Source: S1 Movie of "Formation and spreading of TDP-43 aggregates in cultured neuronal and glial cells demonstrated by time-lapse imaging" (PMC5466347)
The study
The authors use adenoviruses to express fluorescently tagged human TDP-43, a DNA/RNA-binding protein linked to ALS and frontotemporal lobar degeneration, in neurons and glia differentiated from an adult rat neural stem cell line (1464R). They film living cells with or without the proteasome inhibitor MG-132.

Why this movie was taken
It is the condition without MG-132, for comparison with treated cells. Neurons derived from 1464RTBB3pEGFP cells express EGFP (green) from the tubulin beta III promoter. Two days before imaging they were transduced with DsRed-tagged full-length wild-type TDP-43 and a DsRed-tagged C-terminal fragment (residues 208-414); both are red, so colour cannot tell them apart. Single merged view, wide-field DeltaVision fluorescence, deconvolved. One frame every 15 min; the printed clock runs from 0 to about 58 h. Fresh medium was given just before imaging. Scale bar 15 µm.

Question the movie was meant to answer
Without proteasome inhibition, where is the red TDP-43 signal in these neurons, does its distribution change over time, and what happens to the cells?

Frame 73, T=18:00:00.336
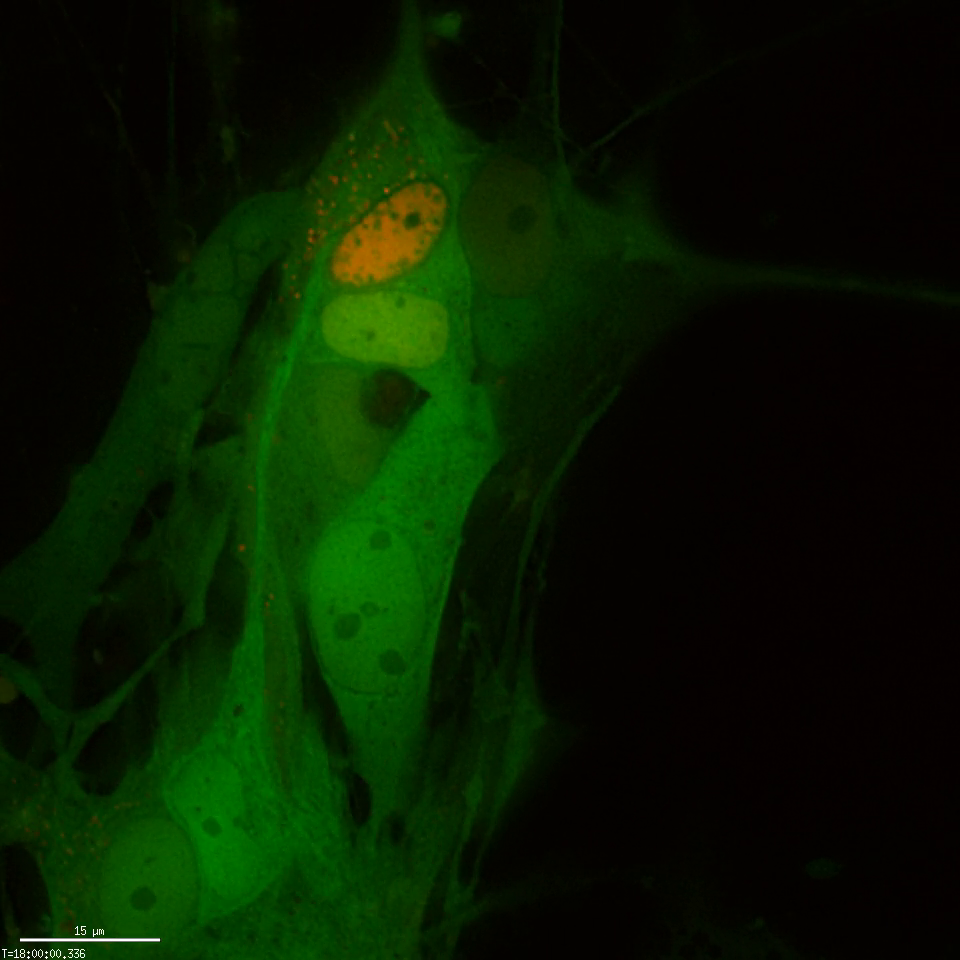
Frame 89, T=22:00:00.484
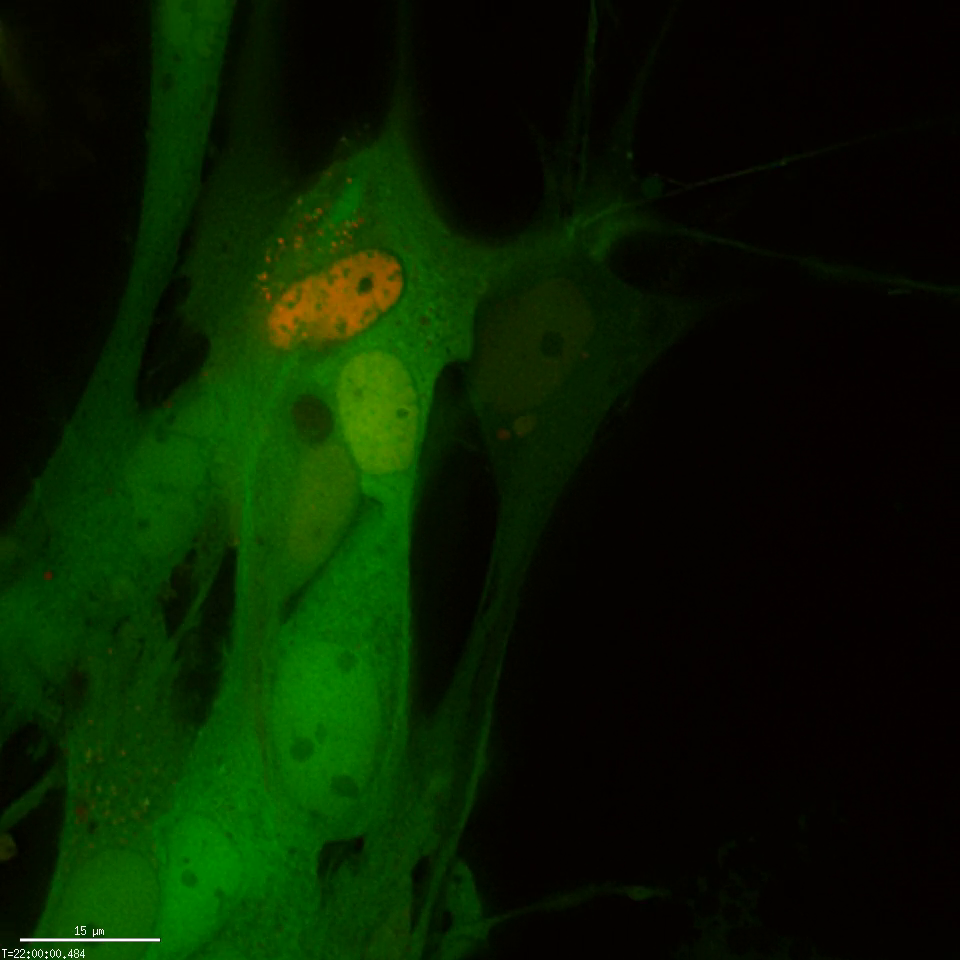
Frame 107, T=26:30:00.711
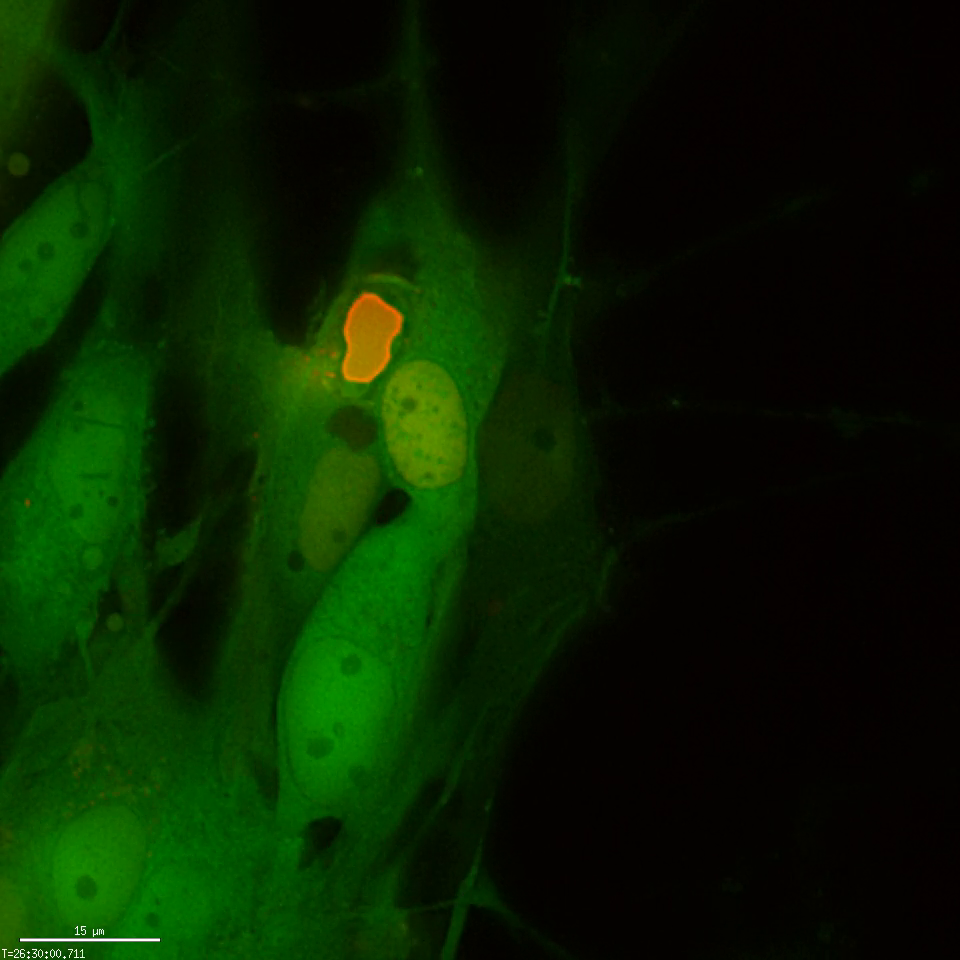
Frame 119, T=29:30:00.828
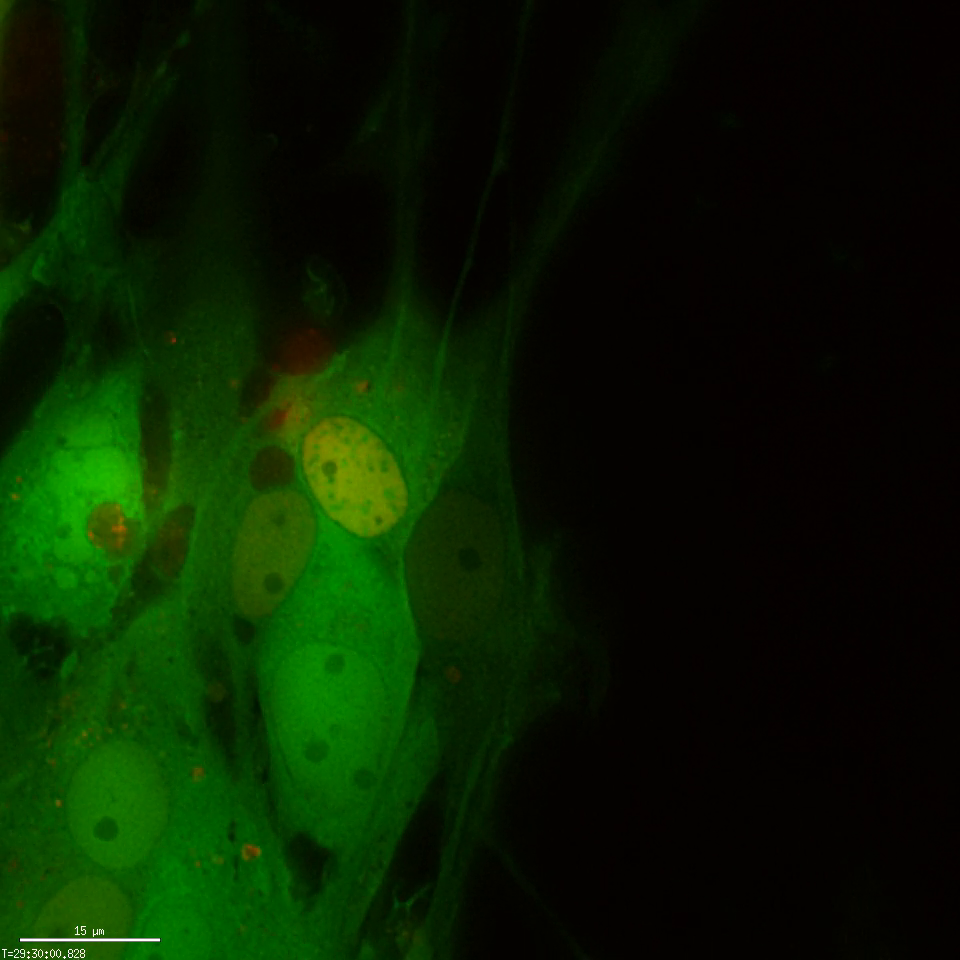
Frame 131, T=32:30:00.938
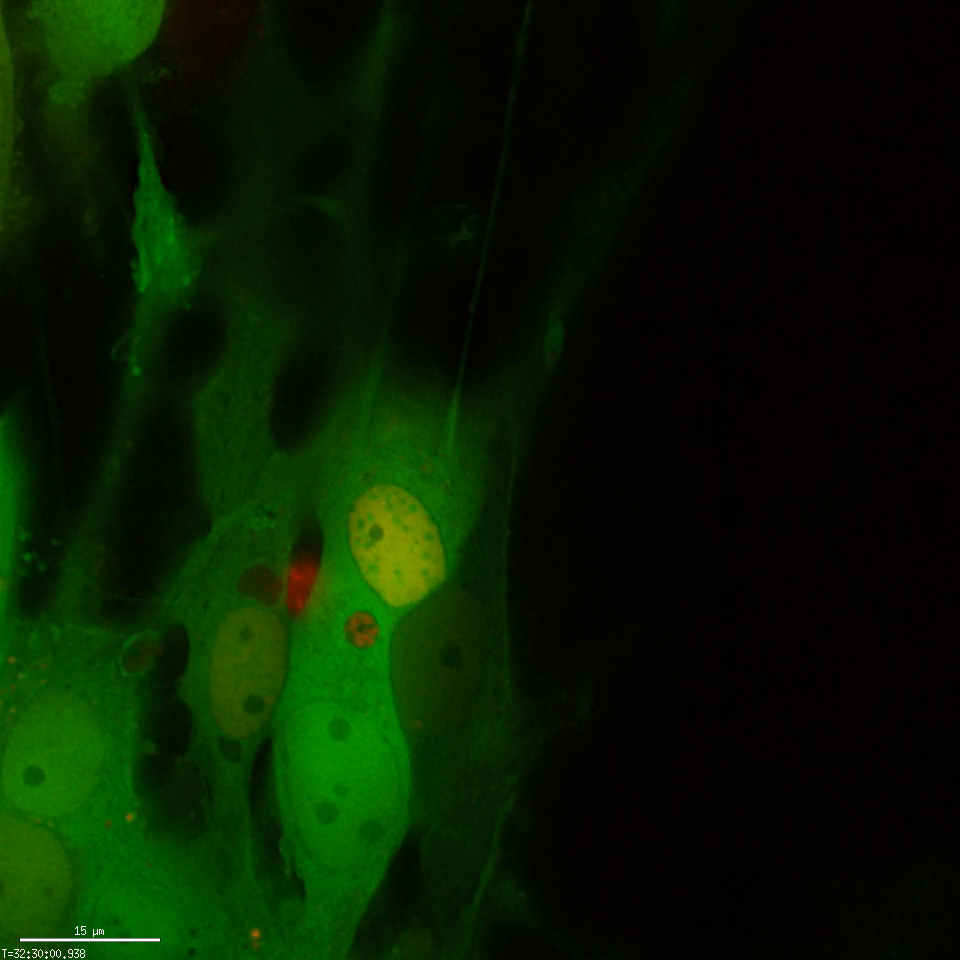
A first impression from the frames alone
Nuclear TDP-43 demixes for hours into a DsRed-rich phase with EGFP-filled, TDP-43-poor gaps that coarsen and move to the nuclear edge. Frames: the gaps are DsRed-poor but EGFP-positive, unlike nucleoli, which are dark in both signals. They start small and scattered, become larger, and end at the nuclear periphery. The central nucleus goes from many small gaps (about frame 120) to larger ones and a scalloped DsRed edge (frames 226-233), while its cell stays alive. The nucleus of the lower group's neuron and, mildly, that of the weakly labelled neuron also become mottled, so several cells share the change with the proteasome uninhibited. Established: TDP-43 has a low-complexity C-terminal domain and can phase separate. Inference: a continuous TDP-43-rich phase may be forming around droplets of TDP-43-poor nucleoplasm or chromatin. The background describes location, not this internal reorganization.

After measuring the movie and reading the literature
TDP-43-poor holes sharpen as nuclei fill
Three nuclei filling with red TDP-43 all contain patches that exclude it, and in the one nucleus that could be followed for hours without over-exposure these patches became darker and somewhat fewer; their late position at the nuclear edge in the other two is confounded by over-exposure.

What the movie cannot test comes first. There is no DNA or speckle marker, no bleaching recovery, no DsRed-only control and no raw stack, and gap fusion was not tracked. Whether these nuclei demix is therefore untested.

What is seen: in 3 of 3 heavily loaded nuclei measured, the red TDP-43 signal is interrupted by dark patches. By eye, nucleoli are dark in green while the other patches are almost invisible there, so EGFP enters them. The numerical split in a check used green thresholds and is not independent proof.

The best record is the lower-left neuron, below the brightness ceiling until about frame 222. There the patches become fewer (rho -0.54) and darker: the ratio to surroundings falls from 0.68 to 0.45 as nuclear red triples (rho -0.88). The central nucleus agrees weakly over 19 frames before it clips; the upper one was not tested for darkening, and its patch count rose before clipping (rho +0.41). Patch area grows convincingly in none. Red inside the patches rises too, which argues against a simple two-phase system with a fixed dilute level.

Timing also changes: in the upper nucleus the patches exist by frame 60. Near frame 91 the nucleus shrinks and a flat bright centre appears.

The retreat to the edge is mixed. Late in the upper and central nuclei the centre sits at one value (166 and 164) with a brighter rim. Clipping and deconvolving an unsaturated frame reproduced this and removed central patches, 14 to 11. So the late scalloped pattern in those two cannot be read at face value. Yet patches moved toward the edge before any plateau in the central (rho -0.70) and lower-left (-0.56) nuclei, and away in the upper one (+0.49). A modest real drift in 2 of 3 nuclei remains, and clipping does not explain it.

My reading, an inference, is that TDP-43 is excluded from compartments that already exist and that this shows more with load, with some remodelling. Demixing and toxicity-driven chromatin change remain open; two of the three nuclei collapse.

The paper calls the signal diffuse and ties rare deaths to high nuclear expression. Its Fig 4b shows these mottled nuclei without comment. None of the five other movies, all with MG-132, shows it clearly. The nearest paper I opened (PMC6814767) describes bright nuclear droplets of an engineered TDP-43; a 2016 paper on vacuolated compartments may be closer but was not available. What is left as new is small: deepening gaps, clear in one nucleus.

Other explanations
1) True demixing into a TDP-43-rich phase, about 20%. For: deepening in C, fewer gaps in 2 of 3, edge drift before saturation in 2 of 3, a bright round body growing in C. Against: gap red not fixed, area growth weak, count rising in A, fusion not shown, 15-min frames, DsRed tends to oligomerise (established knowledge).
2) Chromatin or speckle remodelling from toxicity as the main cause, about 25%. For: A and C collapse (2 of 3); the paper links rare deaths to high nuclear expression. Against: B keeps gaps through 106 frames alive. No marker.
3) Saturation/deconvolution artefact: under 5% for the gaps; about 60% as the main cause of the late edge-only pattern and scalloped plateau in A and B. Against: drift before saturation in B and C.
4) Vector or DsRed-tag effect: no control movie, untestable.
5) Focus drift: may explain isolated jumps (C frames 223-225), not an 80-frame trend.

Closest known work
Nearest opened: PMC6814767 (Schmidt 2019, passages read): live, concentration-dependent nuclear droplets of a TDP43 reporter with RRMs replaced by GFP; full-length gives only small foci. Same: live nuclear assembly with load. Differs: bright droplets in a dilute background and a non-RNA-binding reporter. It cites Schmidt & Rohatgi 2016, 'In vivo formation of vacuolated multi-phase compartments lacking membranes', probably closer but not found in three searches and unread.
PMC11109982 (passages read): human TDP-43 forms fusing nuclear condensates in living zebrafish motor neurons. Differs: bright droplets, not dark gaps.
PMC11668305 and PMC12930980 (reviews, passages read): nuclear TDP-43 bodies and anisosomes with TDP-43-poor cores. Differs: enclosed shells linked to RNA-binding loss.
PMC5830921 (not opened; abstract): liquid nuclear TDP-43 reporters.
Left as new: only the description of EGFP-permeable, TDP-43-poor gaps deepening with load, clear in one nucleus.

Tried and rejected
Gaps as noise or saturation: rejected (unsaturated C). Onset at 91 in A: rejected, present at 60. Field-wide step at 90-91: not seen. Duplicate frames: none. Area growth: not established in any nucleus. Edge drift as wholly artefact: not upheld, because B (-0.70) and C (-0.56) drift before saturation; as general in all three: not upheld, because A goes the other way (+0.49). Nucleolar red as an internal control for blur: too noisy to use. Limits: hull outlines with tracking area jumps, merged gaps, successive frames not independent so rho p-values overstate certainty.

